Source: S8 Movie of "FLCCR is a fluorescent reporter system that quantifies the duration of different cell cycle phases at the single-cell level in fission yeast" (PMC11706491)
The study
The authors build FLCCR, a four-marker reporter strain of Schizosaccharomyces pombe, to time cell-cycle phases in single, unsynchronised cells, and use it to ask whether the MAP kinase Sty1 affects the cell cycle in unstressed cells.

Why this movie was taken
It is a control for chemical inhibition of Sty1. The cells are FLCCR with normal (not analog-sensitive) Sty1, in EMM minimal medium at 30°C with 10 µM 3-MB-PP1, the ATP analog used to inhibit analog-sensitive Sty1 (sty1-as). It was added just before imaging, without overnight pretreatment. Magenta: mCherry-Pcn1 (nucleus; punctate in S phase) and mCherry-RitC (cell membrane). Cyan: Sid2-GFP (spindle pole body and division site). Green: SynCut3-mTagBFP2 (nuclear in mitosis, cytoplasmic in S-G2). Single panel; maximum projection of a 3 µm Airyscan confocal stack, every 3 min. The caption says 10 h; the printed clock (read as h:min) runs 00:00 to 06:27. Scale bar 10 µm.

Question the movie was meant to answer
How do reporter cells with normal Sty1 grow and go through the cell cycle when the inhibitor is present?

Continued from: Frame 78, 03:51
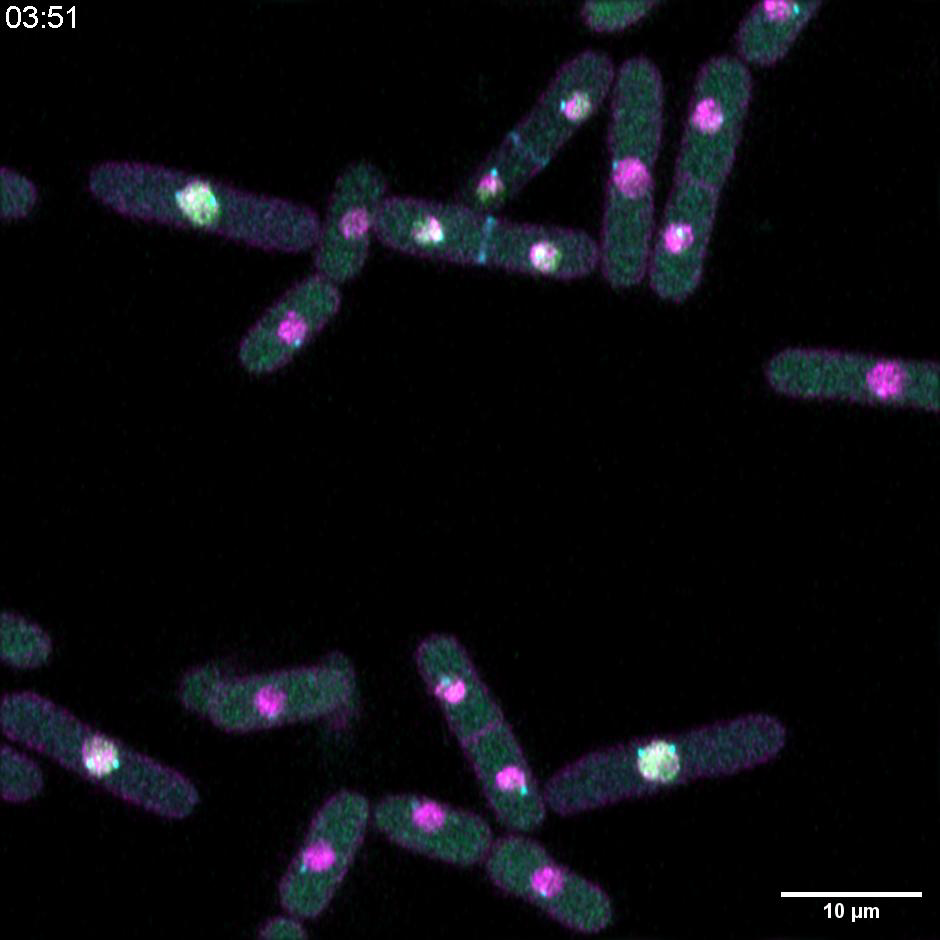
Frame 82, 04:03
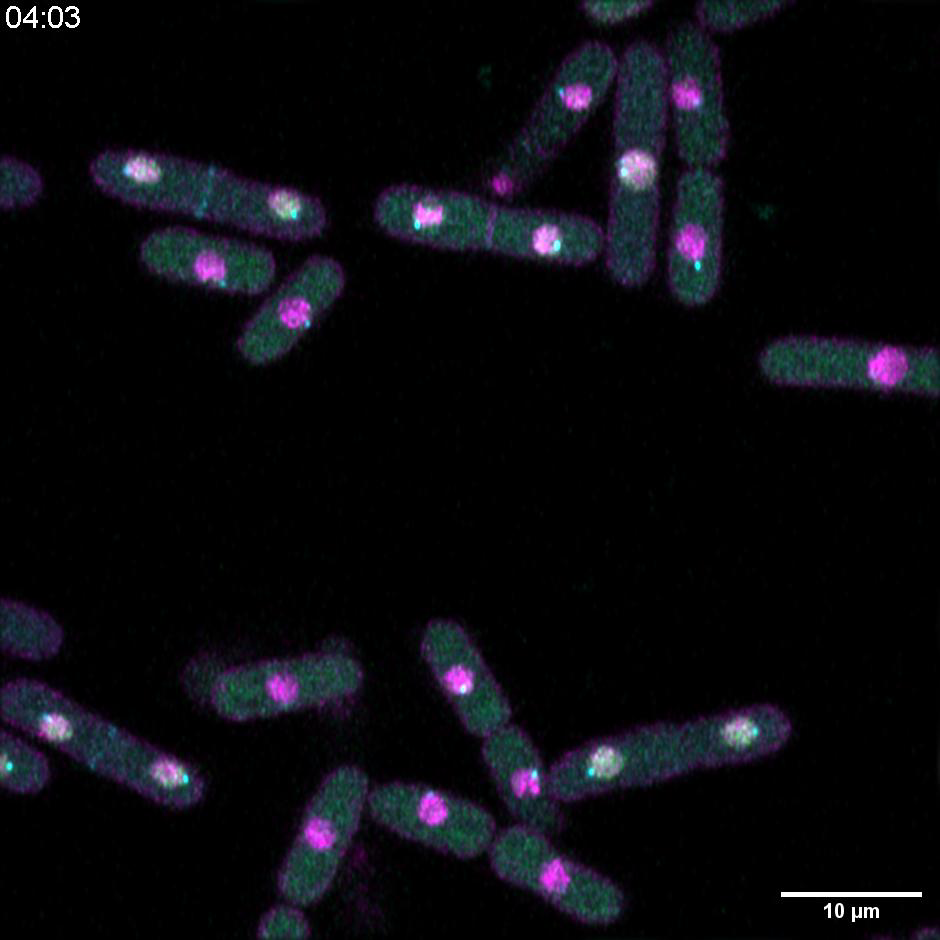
With the inhibitor present for four hours, three long cells go through anaphase almost together, so large cells are not slowed once committed. In the upper-left, left-edge and lower-right cells, paired Sid2 poles stretch the SynCut3-rich nucleus by 03:57 and each cell has two nuclei by 04:00. By 04:03 these are about 9-10 µm apart, moving at roughly 1 µm per minute, as expected of anaphase B. Sid2 already crosses the middle of the upper-left cell and faintly that of the left-edge cell; in the lower-right cell it is not yet clear there.

The upright upper cell now enters mitosis at about 17.5 µm: its SynCut3 moves into the nucleus from about 03:57 while the cytoplasm dims. It is another large entry, though still too few to separate drift from variation.

The lower central cell loses its Sid2 band by 04:03, leaving a RitC-marked partition. The upper-right pair pinches apart by 03:57 and the bottom pair by 04:03, so division also runs to completion.

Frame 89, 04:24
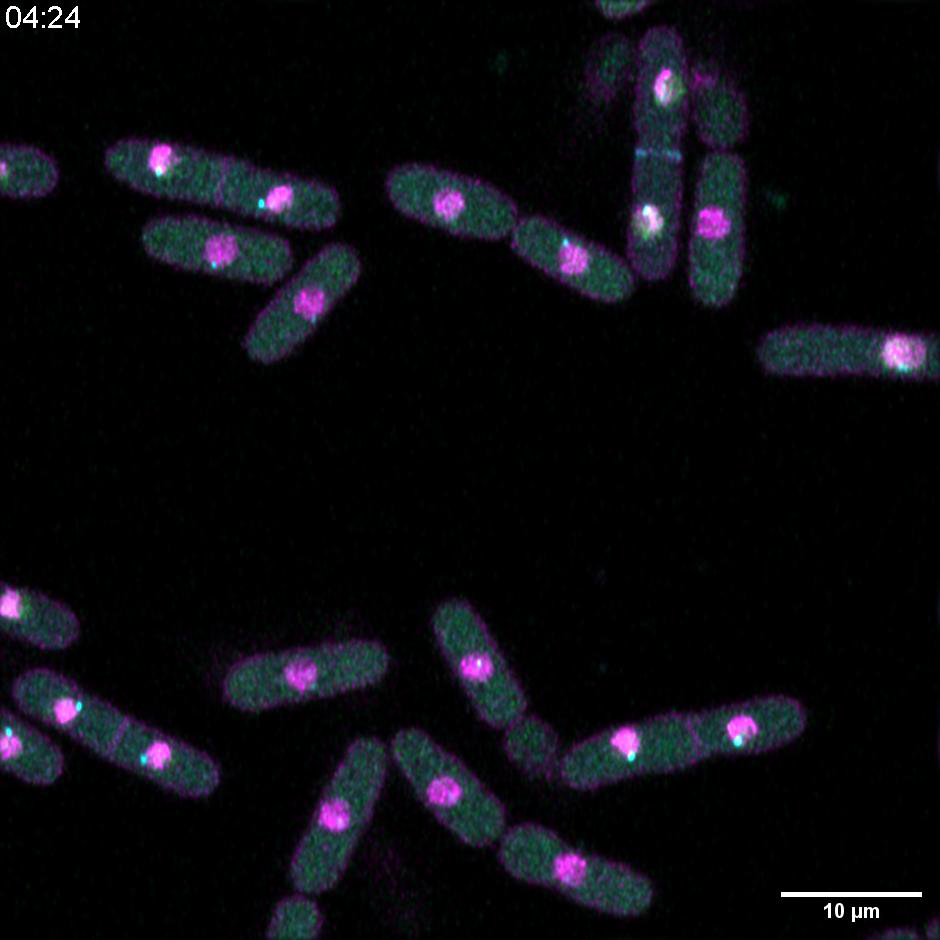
The upright cell, which entered mitosis at about 17.5 µm, divides on the usual schedule, so its large size has not slowed the steps after commitment. Paired Sid2 poles flank its SynCut3-rich nucleus by 04:09, the nucleus stretches at 04:12, and the daughter nuclei are about 9 µm apart by 04:18. Sid2 spans the middle by 04:21, about 24 minutes after import began and 9 after the nucleus stretched.

The three long cells that went through anaphase together form strong Sid2 bands and lose them by 04:24, leaving RitC-marked partitions. SynCut3 is largely cytoplasmic again, consistent with CDK inactivation, and their compact, uneven Pcn1 suggests S phase is under way. The partitioned central pair hinges apart by 04:18, probably as septum digestion releases the daughters.

The right-edge cell's nucleus pales at 04:24 with SynCut3, probably beginning mitosis. Several younger cells lengthen by about 1 µm, so interphase growth continues with the inhibitor present.

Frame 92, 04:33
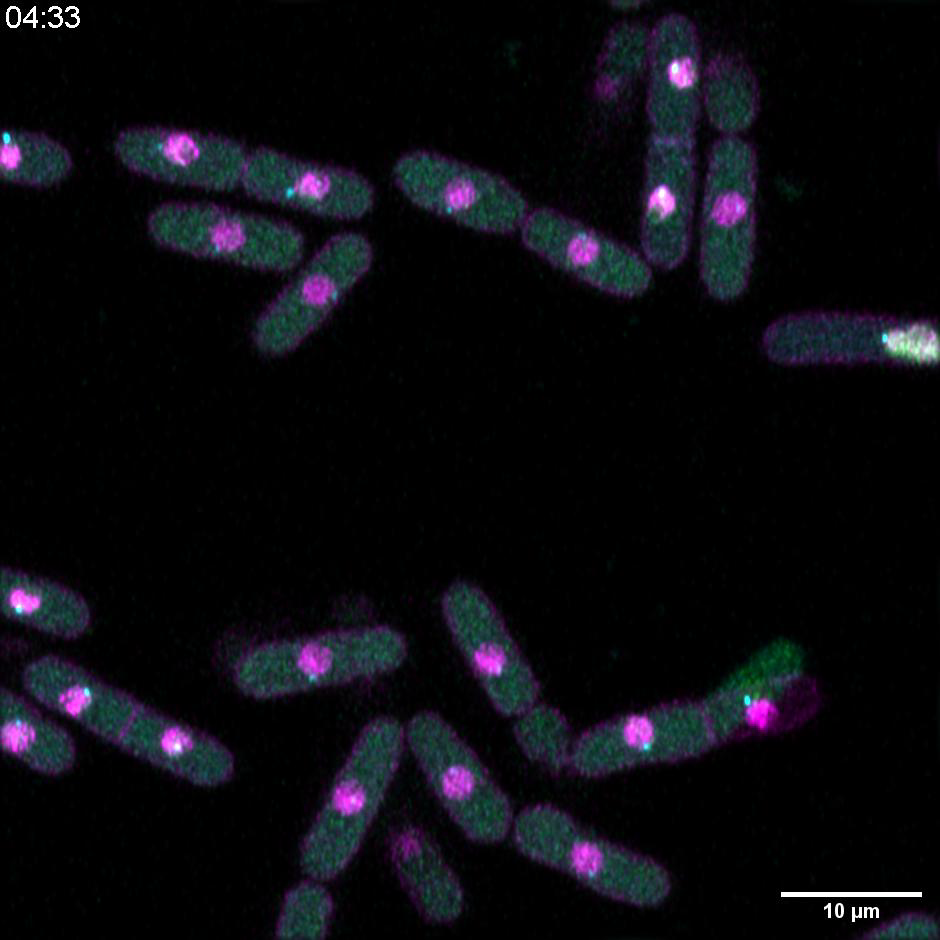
One daughter of the lower-right pair snaps sideways at cell separation, probably because the primary septum gives way on one side and turgor opens the joint within seconds. At 04:33 its Pcn1 and RitC still lie along the old axis while its SynCut3-filled cytoplasm points upward. This mismatch, greatest at the free tip, is not redistribution of the markers: the cell probably swung while the channels were being recorded one after another. The upper-left pair, which divided alongside it, pinches apart by 04:33; the left-edge pair is still joined. Uneven Pcn1 suggests S phase continues through separation.

The right-edge cell was indeed entering mitosis. SynCut3 is strongly nuclear by 04:27 and gone from most of the cytoplasm by 04:30. By 04:33 the nucleus stretches behind a leading Sid2-marked pole, consistent with anaphase starting about nine minutes after import.

The upright cell loses its Sid2 band by 04:33, leaving a RitC-marked partition, so septation finishes normally despite its large size.

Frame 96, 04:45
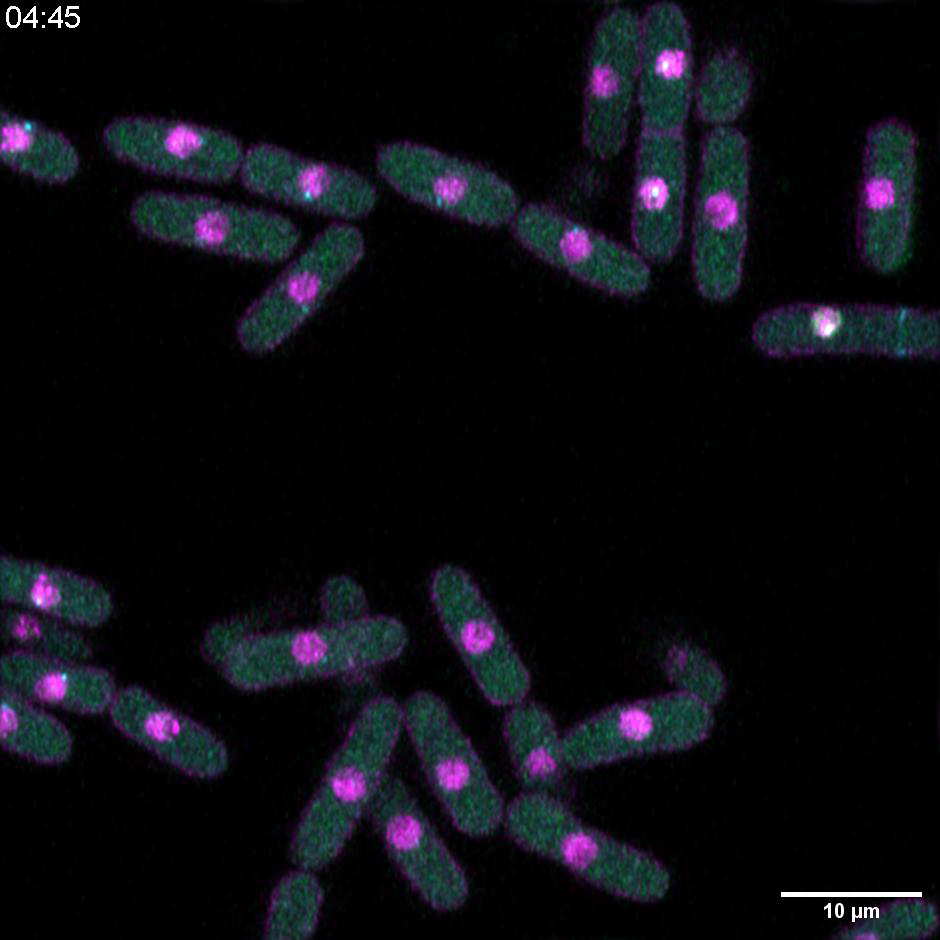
The right-edge cell completes anaphase and assembles its division machinery on the usual schedule, so drug exposure beyond four and a half hours has not visibly slowed mitotic exit. Its visible daughter nucleus moves about 2.5 µm toward the tip between 04:36 and 04:39, probably driven by anaphase B elongation, then slows. By 04:45 Sid2 crosses the middle and SynCut3 is returning to the cytoplasm, about 21 minutes after import began and consistent with falling CDK activity.

The lower-right daughter that snapped sideways keeps hinging, folding back alongside its sister and partly leaving focus, probably because a remnant of wall still tethers them. The left-edge pair pinches apart by 04:45, its uneven Pcn1 suggesting continuing S phase, while the upright pair remains joined at its RitC-marked partition.

No cell in view newly enters mitosis. Several interphase cells lengthen by about 0.5-1 µm. The upright cell appearing above the dividing one has probably swung or drifted into view.

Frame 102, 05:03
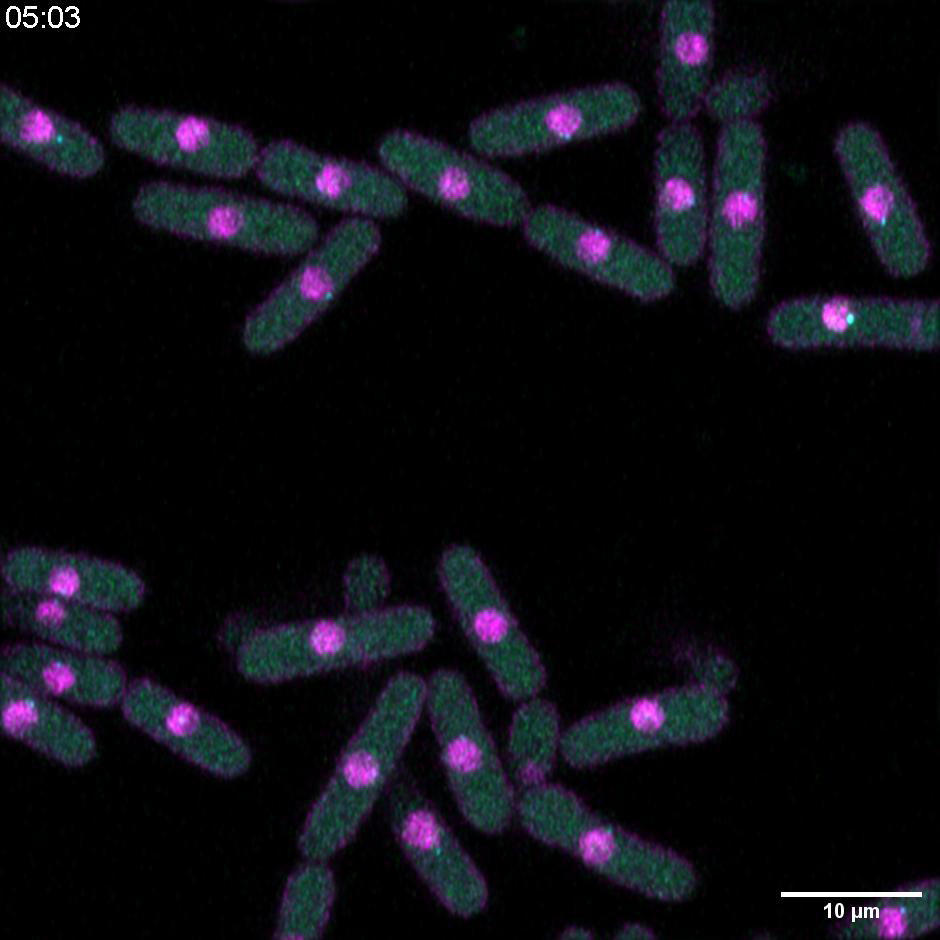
The right-edge cell finishes septation, so the sequence from mitotic entry to partition still runs normally five hours after the drug was added. Its Sid2 band persists to 04:54 and is gone by 04:57, leaving a RitC-marked partition. SynCut3 drains from the nucleus over the same minutes, consistent with CDK inactivation. Its bright Sid2-marked pole swaps sides of the nucleus several times from 04:51, probably because the spindle has disassembled and cytoplasmic microtubules now reorient the nucleus. The upright pair pinches apart by 05:03, completing the division of a cell that entered mitosis at about 17.5 µm.

The bright Pcn1 patch still present in the left-edge daughter at 04:45 is gone by 04:51, and the upper-left daughters show no such patches. About 50 minutes after anaphase, they have probably left S phase for G2, and their nuclei keep enlarging.

No cell in view enters mitosis. Several lower cells and the upright cell beside the pair lengthen by about 1-1.5 µm, to 13-15 µm, still below the 16-17.5 µm of many later entries.

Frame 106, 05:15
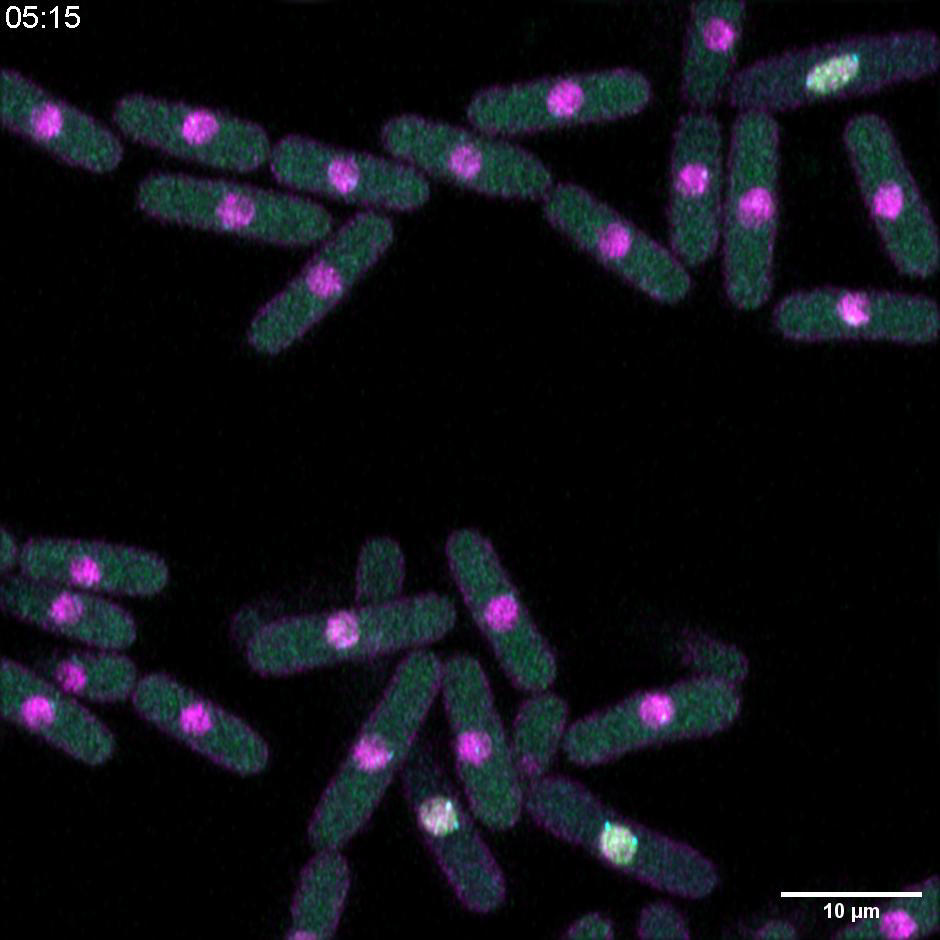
Mitotic entry resumes after a lull: three cells now hold nuclear SynCut3 and a fourth appears to be starting, so cells still pass G2-M after five hours with the drug. A tilted cell near the top swings flat at 05:06, already importing SynCut3. By 05:15 its nucleus stretches between Sid2-marked ends, probably at the start of anaphase. The lower-right central cell begins import by 05:09 and carries paired Sid2 poles across a single nucleus by 05:15. Its partly tilted neighbour follows by 05:12, and the horizontal central cell's nucleus pales while its cytoplasm keeps SynCut3.

The two central cells that lie flat are only about 15-15.5 µm long, below the 16-17.5 µm of several earlier entries. That favours cell-to-cell variation over a steady upward drift in size.

The right-edge daughter rounds its septal end by 05:12, suggesting that it has separated. Its clumpy Pcn1 suggests S phase is under way.

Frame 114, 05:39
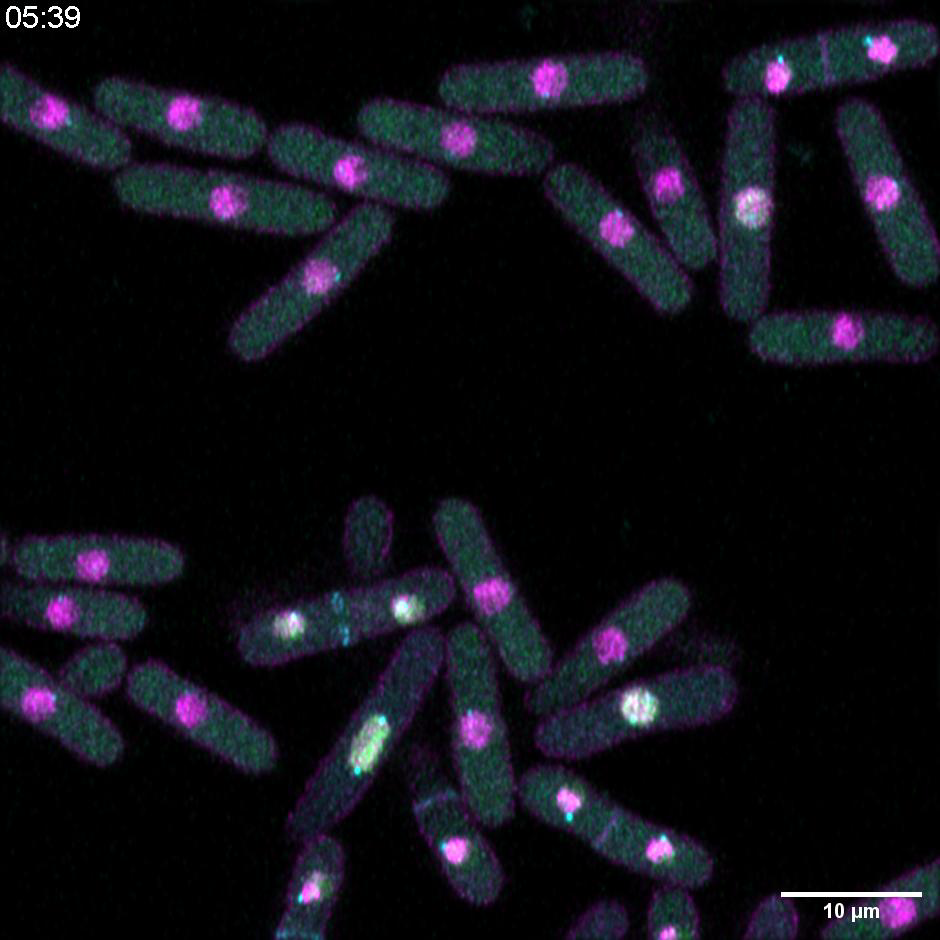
The revived wave of mitosis carries through to septation after more than five and a half hours with the drug, so normal Sty1 cells still show no visible block. The horizontal central cell was indeed starting mitosis: its SynCut3 is strongly nuclear by 05:24, anaphase stretches the nucleus at 05:30, and two nuclei flank a Sid2-marked middle by 05:36, about 21 minutes after import began. The tilted top cell and the lower-right central cell have Sid2 bands by 05:24 and 05:30, which largely give way to RitC-marked partitions by 05:39. Their SynCut3 drains back to the cytoplasm, consistent with CDK inactivation, and their Pcn1 becomes compact and uneven, perhaps at the start of S phase.

Three more cells follow. The diagonal central cell goes from a pale nucleus at 05:30 to a stretching one by 05:39, while its right-hand neighbour and the upright upper cell import SynCut3. Entering at roughly 14.5-17 µm within minutes of each other, these cells again favour size variation over steady drift.

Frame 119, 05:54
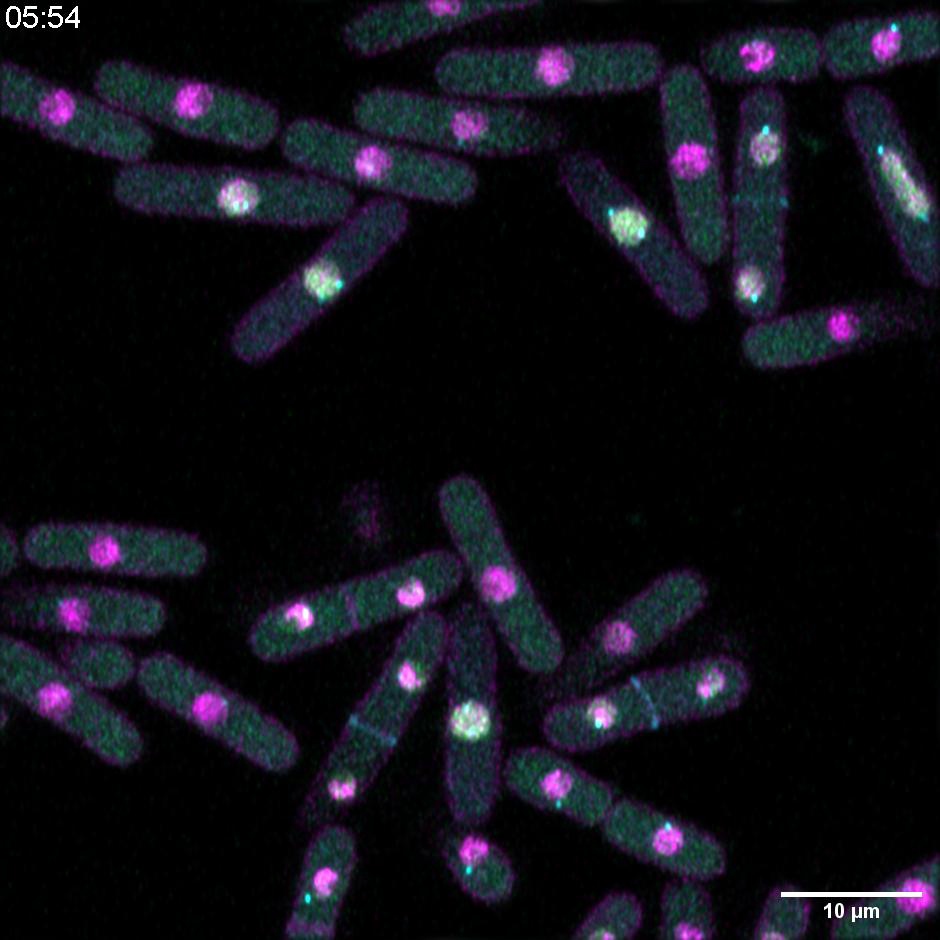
The population makes its densest burst of mitotic entries so far, almost six hours after the drug was added, so G2-M control still shows no visible block. Five more cells concentrate SynCut3 in the nucleus: the right-edge upright cell and the upper-right diagonal cell from about 05:45-05:48, the central upright cell and the lower two of the upper-left group soon after. They are roughly 14.5-17 µm long, within the earlier range. The clustering may reflect related cells of similar age rather than a response to the drug.

The right-edge cell stretches its nucleus by 05:54, about nine minutes after its nucleus first pales. The diagonal central cell drives its nuclei from about 5 to 10 µm apart between 05:42 and 05:45, recruits Sid2 to its middle by 05:48 and bands it by 05:54. Its right-hand neighbour follows three minutes behind, and the upright upper cell now has faint Sid2 flanking its middle.

The horizontal central cell loses its Sid2 band, leaving RitC-marked membrane. The tilted top and lower-right central pairs pinch apart, completing division.

